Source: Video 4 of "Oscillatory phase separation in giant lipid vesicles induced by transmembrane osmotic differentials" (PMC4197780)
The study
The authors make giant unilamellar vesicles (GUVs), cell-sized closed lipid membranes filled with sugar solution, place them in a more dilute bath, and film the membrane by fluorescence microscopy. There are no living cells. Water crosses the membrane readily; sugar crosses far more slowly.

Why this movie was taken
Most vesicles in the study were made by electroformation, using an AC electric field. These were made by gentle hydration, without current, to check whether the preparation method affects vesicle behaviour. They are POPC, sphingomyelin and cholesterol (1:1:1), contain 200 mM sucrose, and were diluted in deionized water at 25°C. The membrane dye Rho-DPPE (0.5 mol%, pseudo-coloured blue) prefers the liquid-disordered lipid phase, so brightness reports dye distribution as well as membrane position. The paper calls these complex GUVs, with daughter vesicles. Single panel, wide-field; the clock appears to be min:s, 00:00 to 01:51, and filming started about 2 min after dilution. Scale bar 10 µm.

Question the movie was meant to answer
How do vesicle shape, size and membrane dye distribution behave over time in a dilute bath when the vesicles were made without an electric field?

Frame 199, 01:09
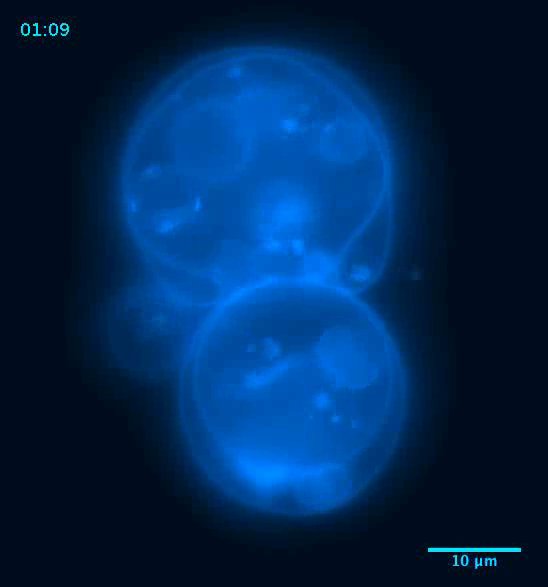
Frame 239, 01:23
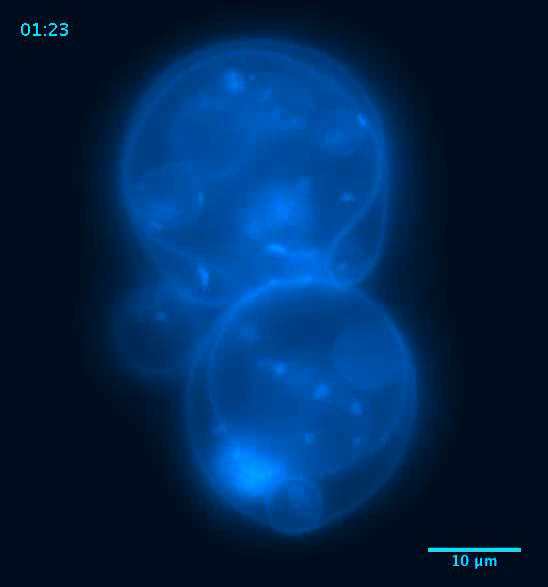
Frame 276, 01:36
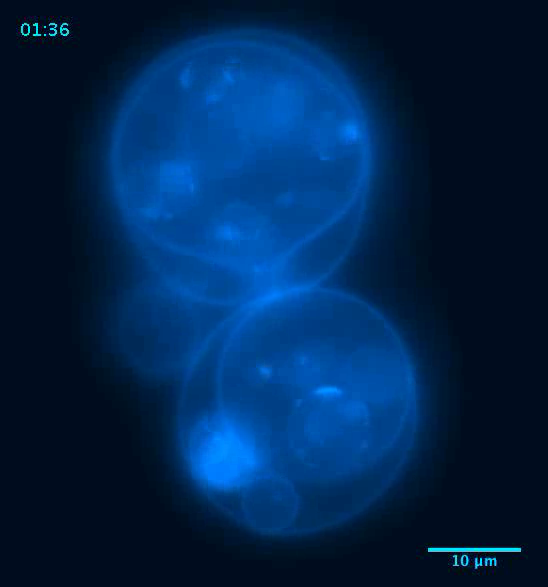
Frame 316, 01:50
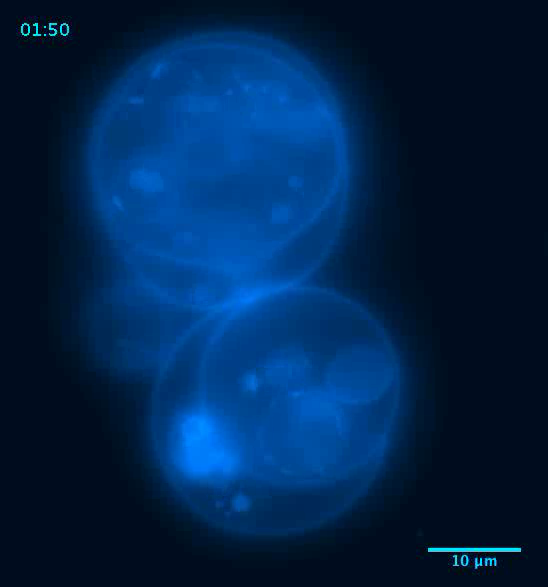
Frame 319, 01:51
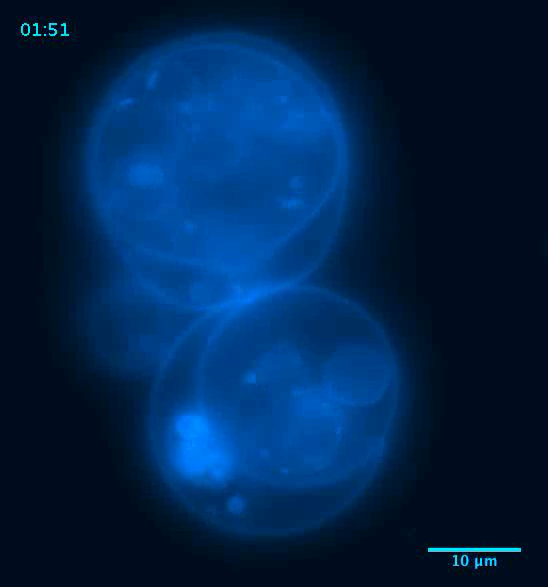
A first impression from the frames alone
A nested compartment repeats swelling, patchiness and sudden shrinkage at nearly constant intervals. Seen: diameter drops at about 01:01, 01:15, 01:31 and 01:44, with Rho-DPPE spots along the contour before the last three and loss of spots at each of those drops. Known: tension can promote phase separation, and a transient pore releases it. Each leak should dilute the trapped sucrose, so intervals would be expected to lengthen. Here they stay at about 13 to 16 s, although the compartment probably vents into a space between walls and not directly into the bath. Inference: the inter-wall fluid may be diluted quickly enough by water from the bath to keep up the drive, or each leak may lose too little solute for slowing to show over four events. No pore was resolved.

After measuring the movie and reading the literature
Inner lipid compartment swells and bursts repeatedly
A lipid bubble inside another lipid bubble swells, becomes spotted and then suddenly shrinks three times, with gaps of 15.4 and 14.0 seconds, which fits the swell-and-burst cycle the paper already describes and is too short a series to show that the rhythm fails to slow down.

What is missing comes first: this compartment has no lumen dye, no resolved pore, no focus stack and no equal-osmolarity control. Bursting and venting are inferred, and a claim about rhythm rests on very few gaps.

Inside the lower daughter a second wall lies within the outer one. Circle fits give a sawtooth: slow growth, sudden drop, slow growth. Three of the four listed drops are patchy collapses, at frames 216/217, 260/261 and 300/301, falling 4.2, 5.4 and 1.7% in diameter. Their four-frame steps are -3.1, -4.1 and -1.6%, against +0.64 +/- 0.31% elsewhere. Dye spots build up on the wall beforehand and vanish at the drop or within a frame or two. Wall kymographs support inward movement at 216 and 260, with inner and outer walls separating; at 300 only the left side clearly moves, and the lumen shifted by about 4 px, so that event is weaker and focus or drift may contribute.

The drop at 61 s is different. No spots precede it, a bright lumenal body leaves the lumen, and both walls move. It looks like expulsion of contents. At 53 s a weak spotted state collapsed with no measured shrinkage. The like-for-like gaps are 15.4 and 14.0 s. The expulsion adds 14.8 s, but counting the 53 s collapse instead gives about 22 s, which is not constant.

The biology is the paper's own: water enters, tension rises, domains appear, a transient pore relieves tension. Its supplement from this very movie marks two enclosed daughters as oscillating, to 22 s, and Figure 6 treats nested cycling and expulsion. Spot build-up and loss repeats in 3 of 3 hypotonic movies opened.

Published periods lengthen three- to tenfold before a quiescent state at 60-120 min, with scatter. By eye, 8 of 56 triplets are as constant as this one, or about 5 of 56 with reading error: uncommon, not exceptional. Video 8's daughter, described as expelled, collapses 19, 22 and 21 s apart, while a Video 7 vesicle's gap lengthens about 10%. Swelling rates of 0.077, 0.059, 0.111 and 0.055 um/s show no trend.

Dilution of the inter-wall fluid remains possible but untested. This is a real example, in one compartment, of a known cycle; the claim of constant intervals is not established. A longer recording with separate dyes in the lumen and the inter-wall space would decide it.

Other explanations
1. Focus change or rotation mimics the drops (about 0.1 as main cause). Against: spots vanish at the same time, and inner and outer walls separate while the outer wall does not shrink in step. For: wide-field only, lumen landmarks shift 2-4 px at 260 and 300, and the 300 event lacks a right-side step. A contribution to drop size is likely; it is likelier still at 61 s, when both walls and contents moved.
2. Codec artefact (about 0.02). Against: 261 is not on a keyframe, and deflation lasts several frames. For: two of three events sit on keyframes.
3. Dilution of inter-wall fluid by bath water sustains the drive (reader's inference; about 0.15 as a material contributor). For: the gap widens at lower left, and swelling does not clearly slow. Against: swelling rates scatter twofold and no solute was measured. Untested.
4. Too little solute lost per burst for slowing to show. The drops of 1.7-5.4% in diameter equal about 5-15% of volume, so expected lengthening is of order 10% per cycle, inside the published scatter. Favoured, inferred.
5. Chance regularity over so few gaps. Not separable from 4.

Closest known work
PMC4197780 (source, opened): nearest. Same movie, lipid mix and cycle, with nested daughters oscillating and expulsion. What is left: the cycle of this one inner wall measured by diameter and spots; its intervals are not established as unusual.
PMC10859933 (opened in passages): nested buds in a vesicle swell, become patterned and release solute into the mother lumen; the authors call transient pores consistent but not deduced. Differs: no counted cycles at an inner wall, different loading.
PMC8121316, PMC9040846, PMC13674224: seen in searches, not opened.

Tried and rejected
The upper compartment as an internal control was too noisy (null SD 1.65%, residual 1.7 px). Outer-wall circle fits were unreliable, so no outer volume is claimed. Inner fits at frames 161-168 jumped to the outer wall and were ignored. Right-wall ray tracking hopped between walls and was replaced by kymographs. Searches for dedicated models of pulsing vesicles found none. My earlier figure of about one triplet in six counted only two panels; over all panels it is 8 of 56, or about 5 of 56 with reading error.

